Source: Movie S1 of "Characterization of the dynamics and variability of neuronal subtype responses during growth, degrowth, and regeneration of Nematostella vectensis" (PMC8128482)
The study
The authors follow identified neurons in living Nematostella polyps carrying the NvLWamide-like::mCherry reporter while the animals are fed, starved or regenerating after being cut, and they also test the animals' behaviour under these conditions.

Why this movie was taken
It is the before-starvation (time 0) record of a touch test on one normally fed polyp, to be compared with the same individual after 7 weeks without food. The polyp sits in a dish of Nematostella medium under a microscope, with no paralytic. Once its tentacles are relaxed, a toothpick is brought in slowly and its tip touches the oral region (the mouth end, surrounded by tentacles). The test is done three times per animal; which trial this is, is not stated. Single greyscale transmitted-light view; no fluorescent marker is shown. The file lasts about 7 s at 3 frames/second, with about 22 distinct frames; no clock or scale bar is visible in the frames supplied, and whether playback is in real time is not stated.

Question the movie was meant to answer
What, if anything, does a normally fed polyp do when its oral end is touched?

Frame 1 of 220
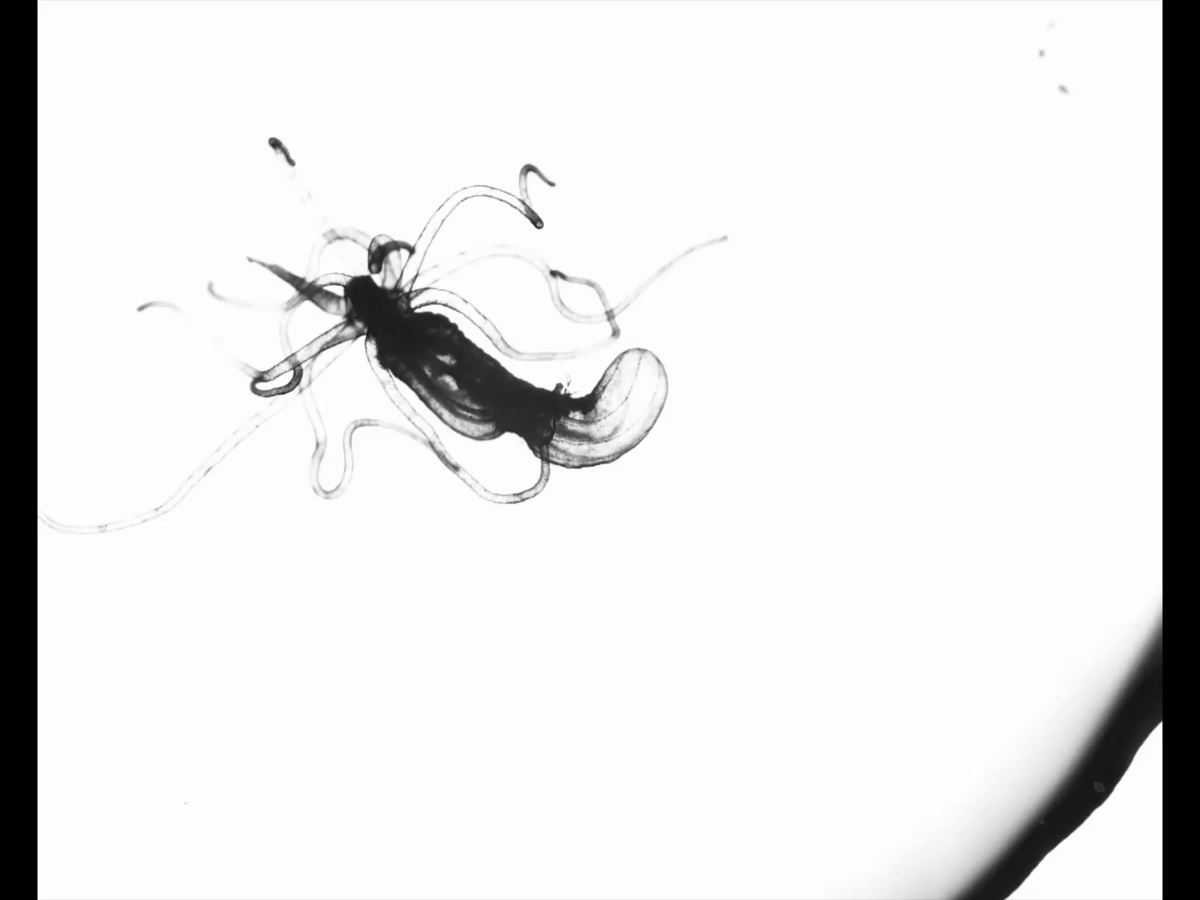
This fed polyp is at rest with its hydrostatic skeleton filled: its tentacles are long, thin and translucent, several of them as long as the body or longer, and the rounded aboral end (the physa) is swollen and clear enough to show fine lines running along it, probably mesentery insertions. The tentacles ring the mouth at the narrow, dark end. The column behind it is opaque because light must cross the pharynx and the folded mesenteries, and perhaps gut contents.

A sea anemone has no rigid skeleton. Its muscles work against water held in the gut cavity, which continues into the hollow tentacles. In *Nematostella*, other work places longitudinal muscle in the tentacle ectoderm and strong retractors in the eight mesenteries, with ring muscle opposing them. A diffuse nerve net links sensory cells to these muscles without a brain.

The touch will test whether a stimulus at the mouth stays local, shortening a few tentacles, or spreads through the net and recruits the column's retractors. No toothpick is in view yet, so this is the baseline. A few tentacles already have dense, hooked or curled tips, probably spontaneous local contraction, although a tentacle seen end-on would also look darker.

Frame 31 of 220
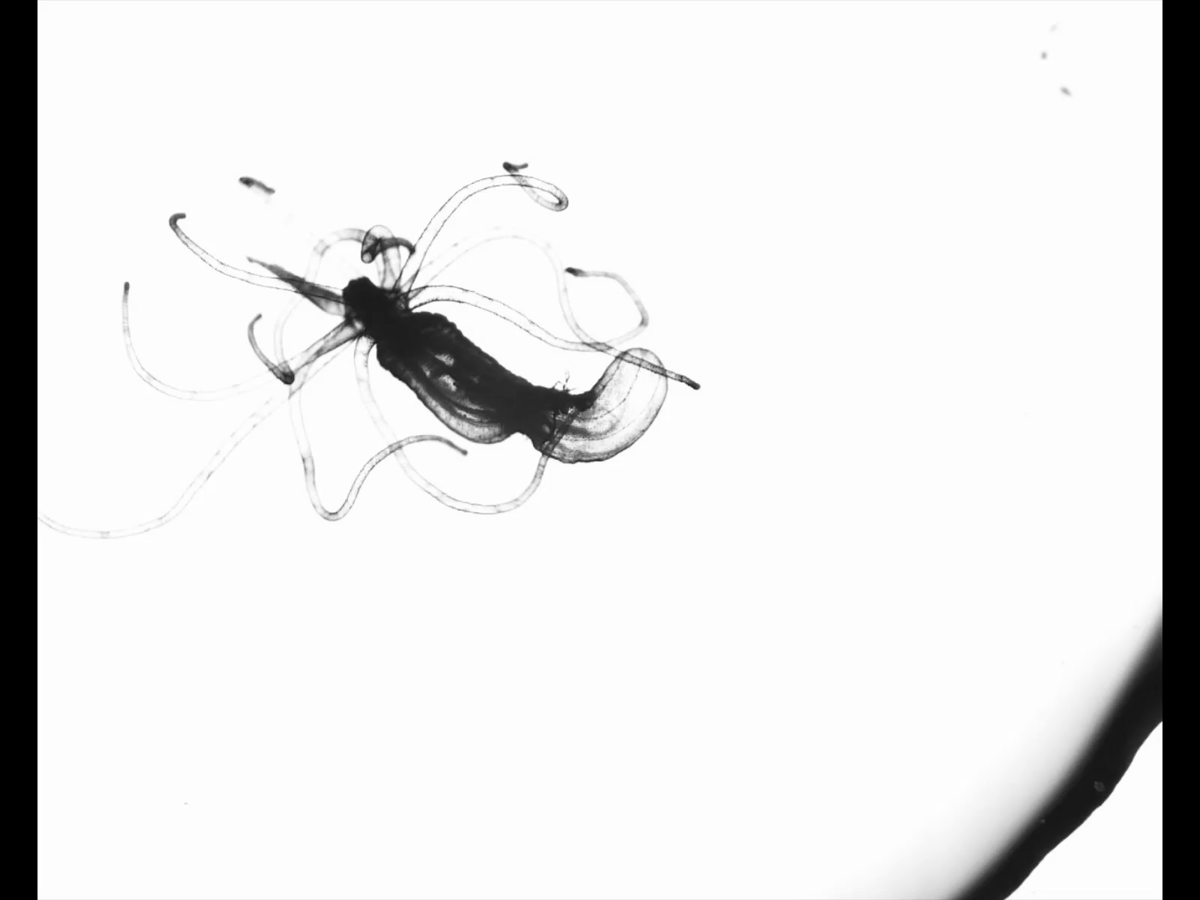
The polyp is still unstimulated, and its tentacles move one by one while the column stays still. One long tentacle swings down across the physa, a folded one near the mouth opens into a hook, and others sweep into focus or drift, while the column and inflated physa keep their outline. Neighbouring tentacles move in different directions and particles in the water barely shift, so a current is unlikely to explain all of this. More probably, longitudinal muscle shortens along one side of a fluid-filled tentacle and bends it, under local nerve-net control. Such sweeping would widen the area searched for prey.

With no toothpick in view, these bends are background activity: the touch response must exceed them, for example by shortening many tentacles together.

The dark tips need not mean contraction, as I first suggested: the tentacle over the physa is extended yet has a dark tip. In *Nematostella*, tentacle tips are known to be packed with stinging cells, which may add to their density.

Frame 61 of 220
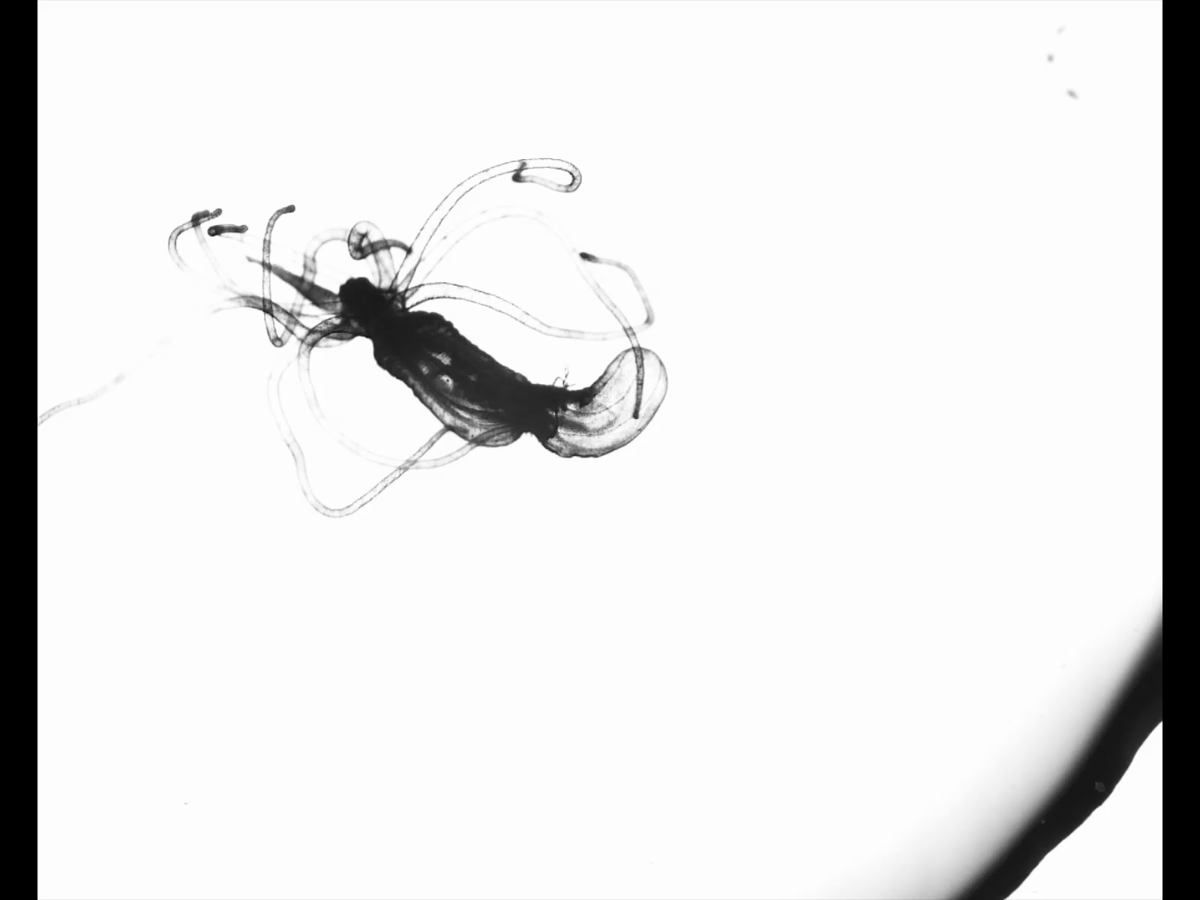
The polyp still shows no body-wide response: its tentacles keep bending while the column and inflated physa hold almost the same shape, so the column's retractors have not been visibly recruited. The movement is now uneven around the mouth. On one side, several tentacles swing step by step the same way, bringing tips together ahead of the mouth, and one very long tentacle swings with them, partly out of focus. Across the ring most tentacles keep their curves, though the tip over the physa bends back toward the column. Below the column, an S-shaped tentacle straightens.

These tentacles remain long, so one-sided shortening of longitudinal muscle bending fluid-filled tubes explains them better than withdrawal. The shared direction weakens my earlier argument against water movement: local nerve-net coordination could produce it, but so could water pushed by an approaching toothpick. Distant particles barely shift and no toothpick is visible, so I cannot call this a touch response.

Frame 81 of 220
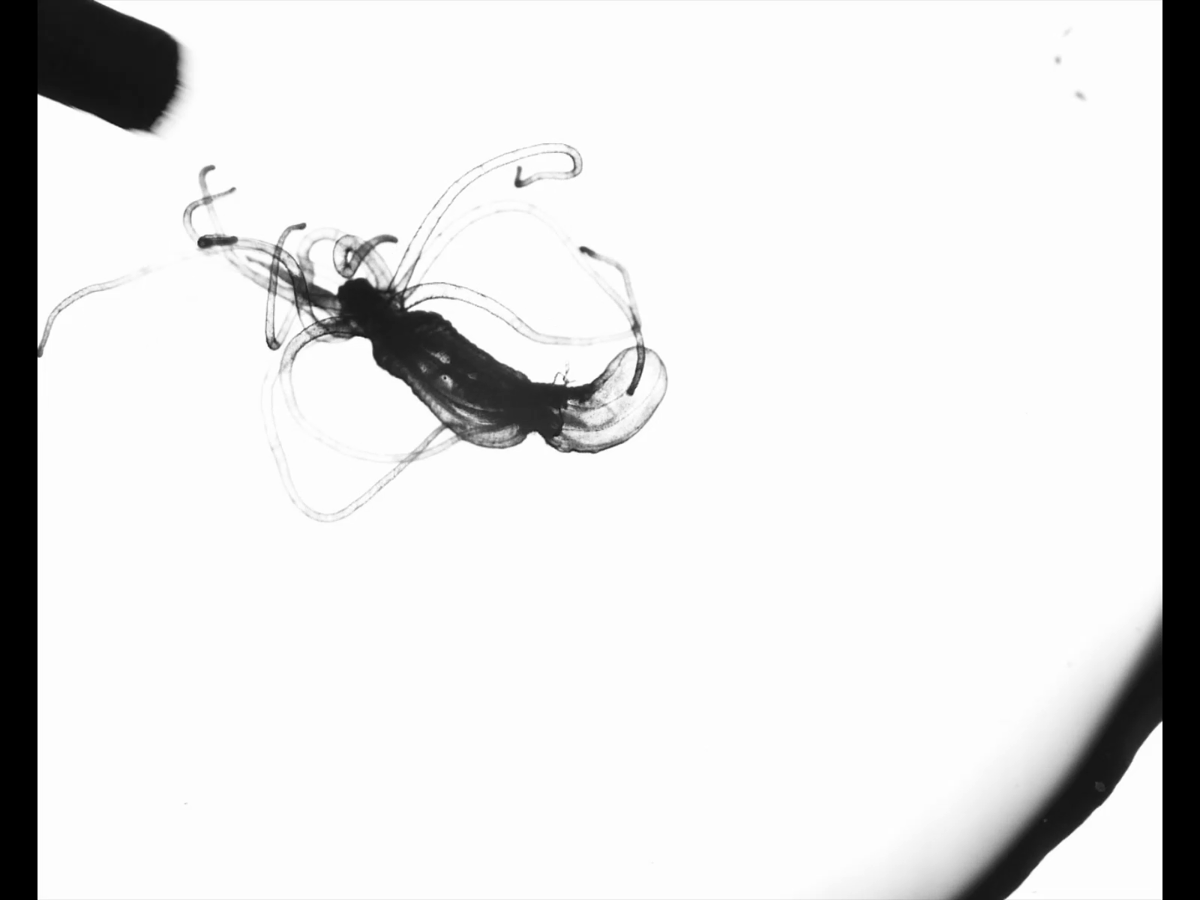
The polyp has not been touched yet: the toothpick has entered on the mouth side, but clear water still separates it from the nearest tentacle tips. The tentacles stay long and the column and physa keep their shape, so its approach alone has not produced a visible withdrawal.

The tentacles ahead of the mouth keep moving separately. Two overlapping tips part, one straightening toward the toothpick, and the very long tentacle swings to that side, faster as the toothpick comes in. The distant particles, nearly still before, now drift slightly away from it, so some water is moving. A simple push would not carry tentacles toward the toothpick, although swirling water could. Because the sweeping began before the toothpick was visible, ongoing muscle-driven bending probably contributes, and I cannot call it reaching.

Sea anemone tentacles are known to carry ciliated mechanosensory cells that can detect water movement. If these are responding here, they have not visibly recruited the retractors.

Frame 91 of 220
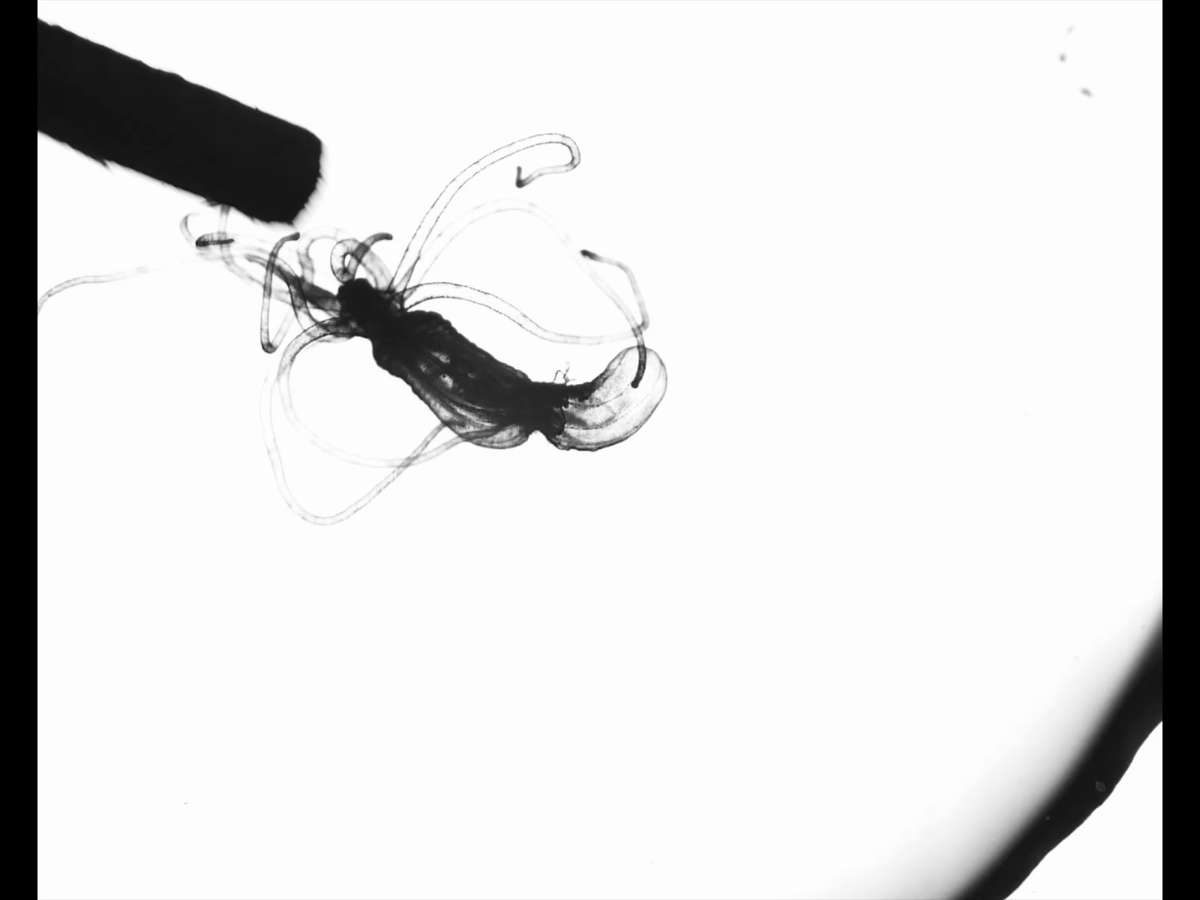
The toothpick has reached the tentacle crown, but the polyp has not visibly withdrawn. The tentacle that had straightened toward it now runs under its edge with its tip hidden, and a neighbouring hooked tip has blurred as if displaced in depth. This may be first contact, but a single view from above cannot separate touching from passing over or under. The toothpick's end is still short of the mouth.

The other tentacles keep their length, and the column and physa hold their outline, so neither widespread tentacle shortening nor retractor contraction is evident. The very long tentacle still swings, and distant particles drift slightly farther from the toothpick, so moving water remains a possible contributor.

If a tentacle has been touched, its sensory cells may have fired without yet recruiting the body. In other sea anemones, retractor contraction can require repeated nerve-net impulses that facilitate transmission to muscle. Here, a weak stimulus, response delay or no contact would look the same.

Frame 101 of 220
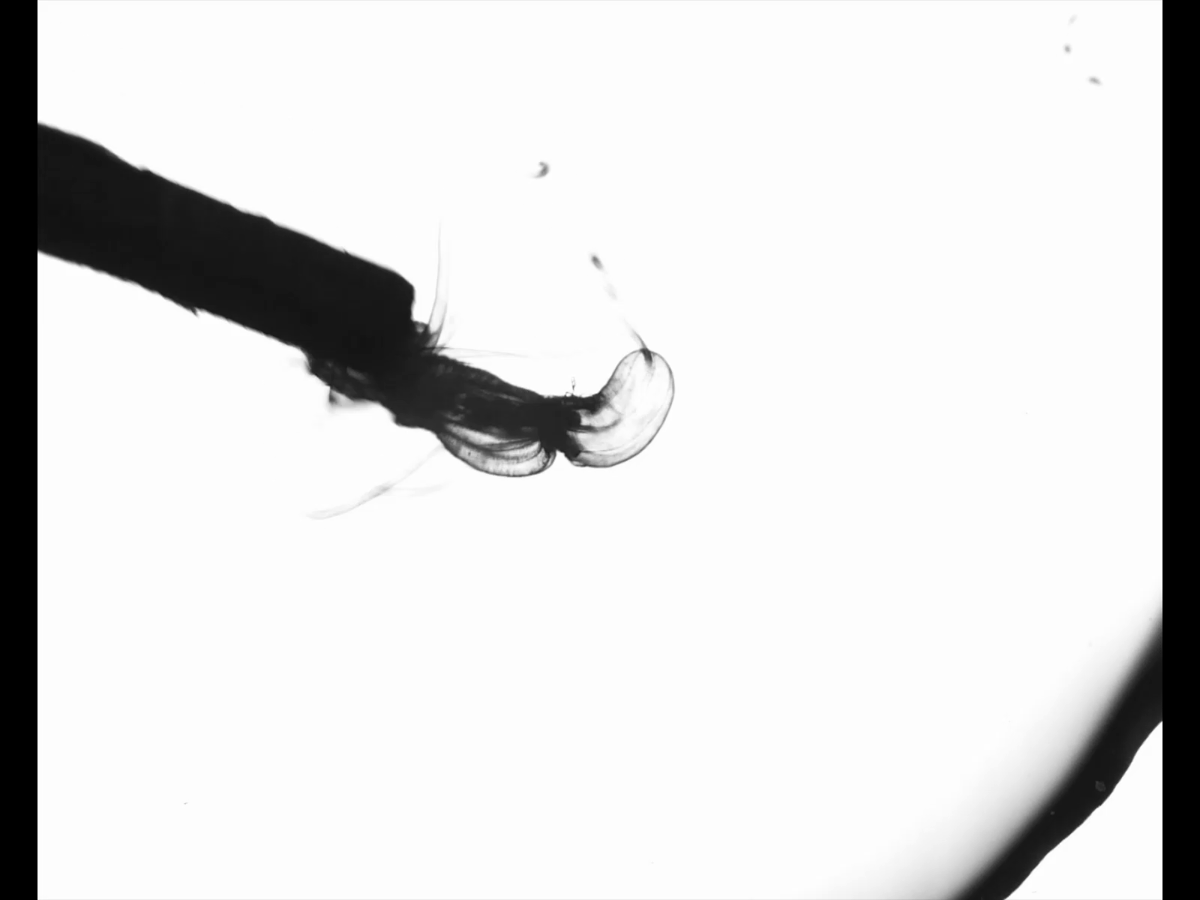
The toothpick now covers the polyp's oral end, and the body changes shape for the first time. Dark, bunched tissue, probably the crowded tentacle bases and mouth region, lies along the toothpick's edge. Farther back, the column wall bulges outward and clears, and the waist in front of the physa sharpens. The physa keeps its curve and has barely shifted, but it is slightly fuller than before contact, so the animal has not simply been pushed along.

This fits gut-cavity fluid being forced aborally as the oral end is compressed. Mesentery retractors, recruited through the nerve net, could be driving it by pulling the mouth end back, but the toothpick pressing on a soft, fluid-filled tube would do the same. With the mouth hidden, I cannot tell them apart.

The crown has probably begun to withdraw. The tip that lay over the physa has left its place, and most other shafts are blurred or hidden. Two tips, one beside the physa and one farther out on the same flank, are still close to their earlier positions. The blur suggests fast movement or a shift in depth, so the amount of shortening cannot yet be judged.

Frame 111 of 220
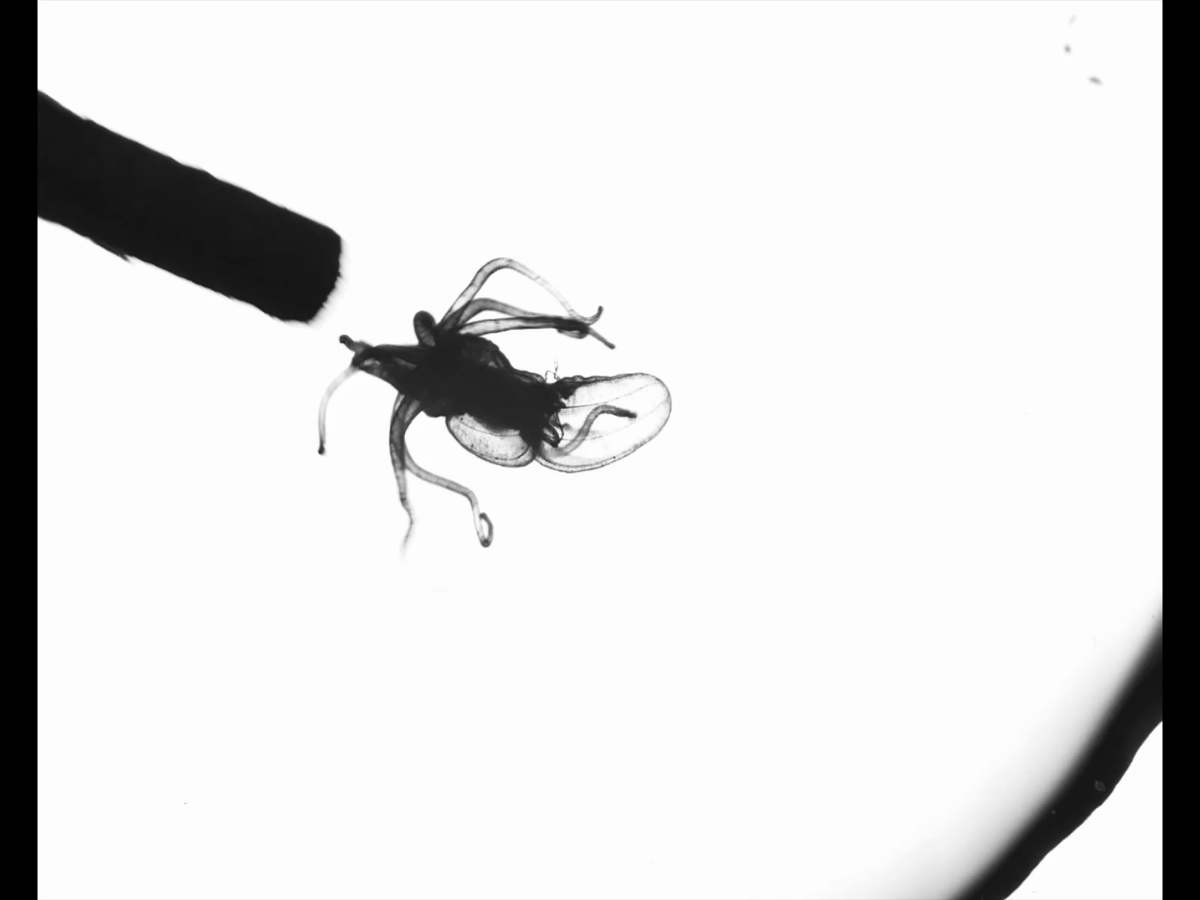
The polyp has now contracted actively: the toothpick has pulled clear of the mouth end, yet the column stays bunched and opaque, about a third shorter than before contact, instead of springing back. This favours muscle over the simple squeezing I could not exclude earlier. The mesentery retractors, recruited through the nerve net, are the probable drivers, although slow passive recovery could contribute so soon after release. In *Nematostella*, touching a tentacle typically contracts it locally, whereas strong, repeated touches recruit the column's longitudinal muscle (PMC8846589).

The tentacles that are back in view are thicker and darker than at rest, and most look shorter, some with bent or looped ends. This fits longitudinal muscle shortening around the crown, but they remain outside, so the withdrawal is partial. Those nearest the toothpick are gathered into a point toward it. Dragged water or sticky threads could do this; stinging is less likely, because *Nematostella* stinging capsules were found to need prey chemicals as well as touch (PMC10617991).

Gut-cavity fluid has probably moved aborally: the physa has straightened and become broader, without becoming longer, and the clear column bulge is shorter but deeper. Such a reservoir would let the oral end shorten without expelling all its fluid, although a turn of the physa could also change its outline.

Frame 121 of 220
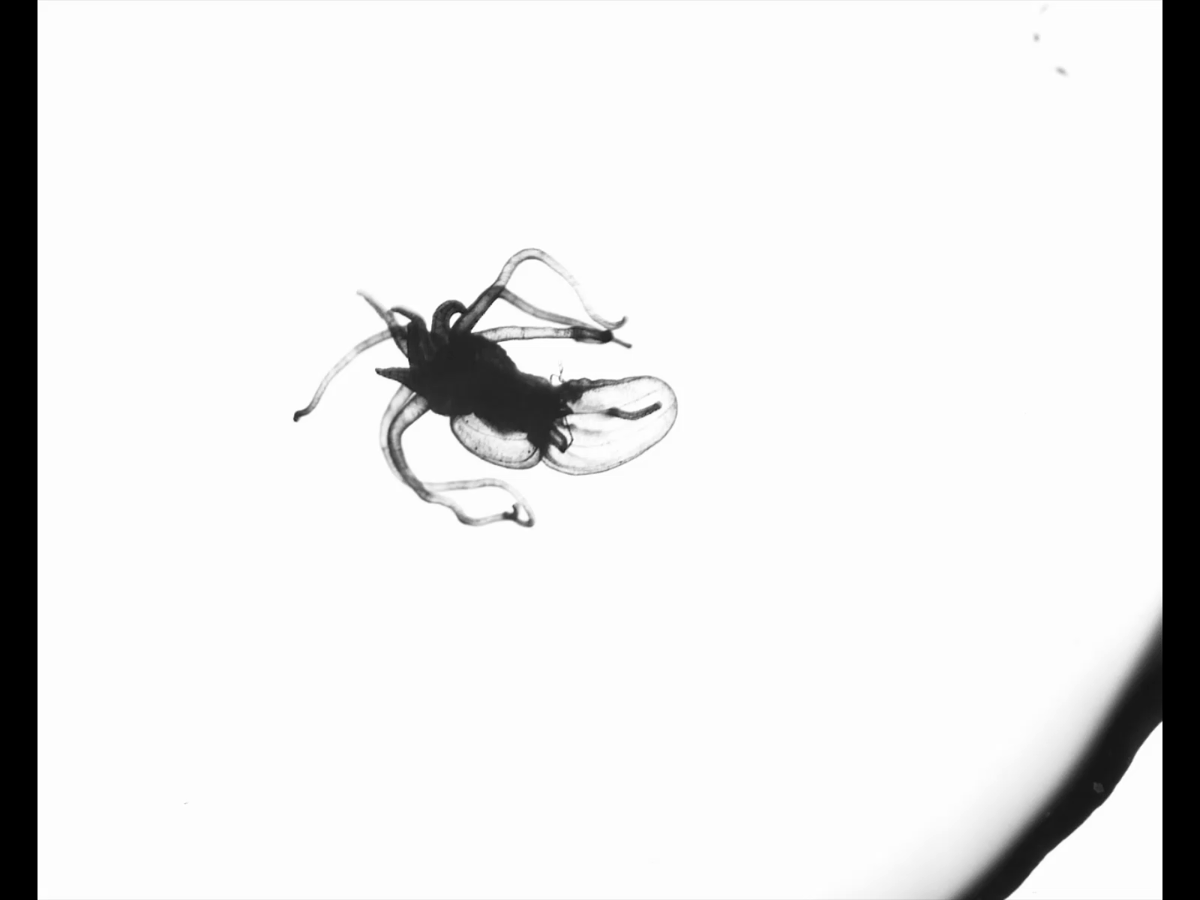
The polyp is holding its contraction with the toothpick out of view, which strengthens the case for muscle over passive squeezing. The column remains short, opaque and wrinkled behind a blunter crown, at a little over 60% of its length before contact, probably because the mesentery retractors are still active. The physa and the clear column bulge stay inflated, so gut-cavity fluid has not visibly been lost or returned to the oral end.

The tentacles that were gathered toward the toothpick have come apart. One is now a short, dark cone and others are thick hooks, as expected if longitudinal muscle has shortened them. Their separation fits release from a tug, though adhesion remains a guess.

The shortening reaches beyond the touched side. Flanking tentacles still extend, but the shafts that can be followed are roughly 60 to 75% as long as flanking shafts were before contact, and no tentacle ahead of the mouth now reaches even half as far as the longest did. The response is therefore crown-wide but graded, strongest beside the mouth. Individual tentacles cannot be matched with certainty across the hidden contact.

Two on one flank swing their tips aborally while distant particles drift the opposite way, toward where the toothpick left. This favours active bending, although local swirls could contribute.

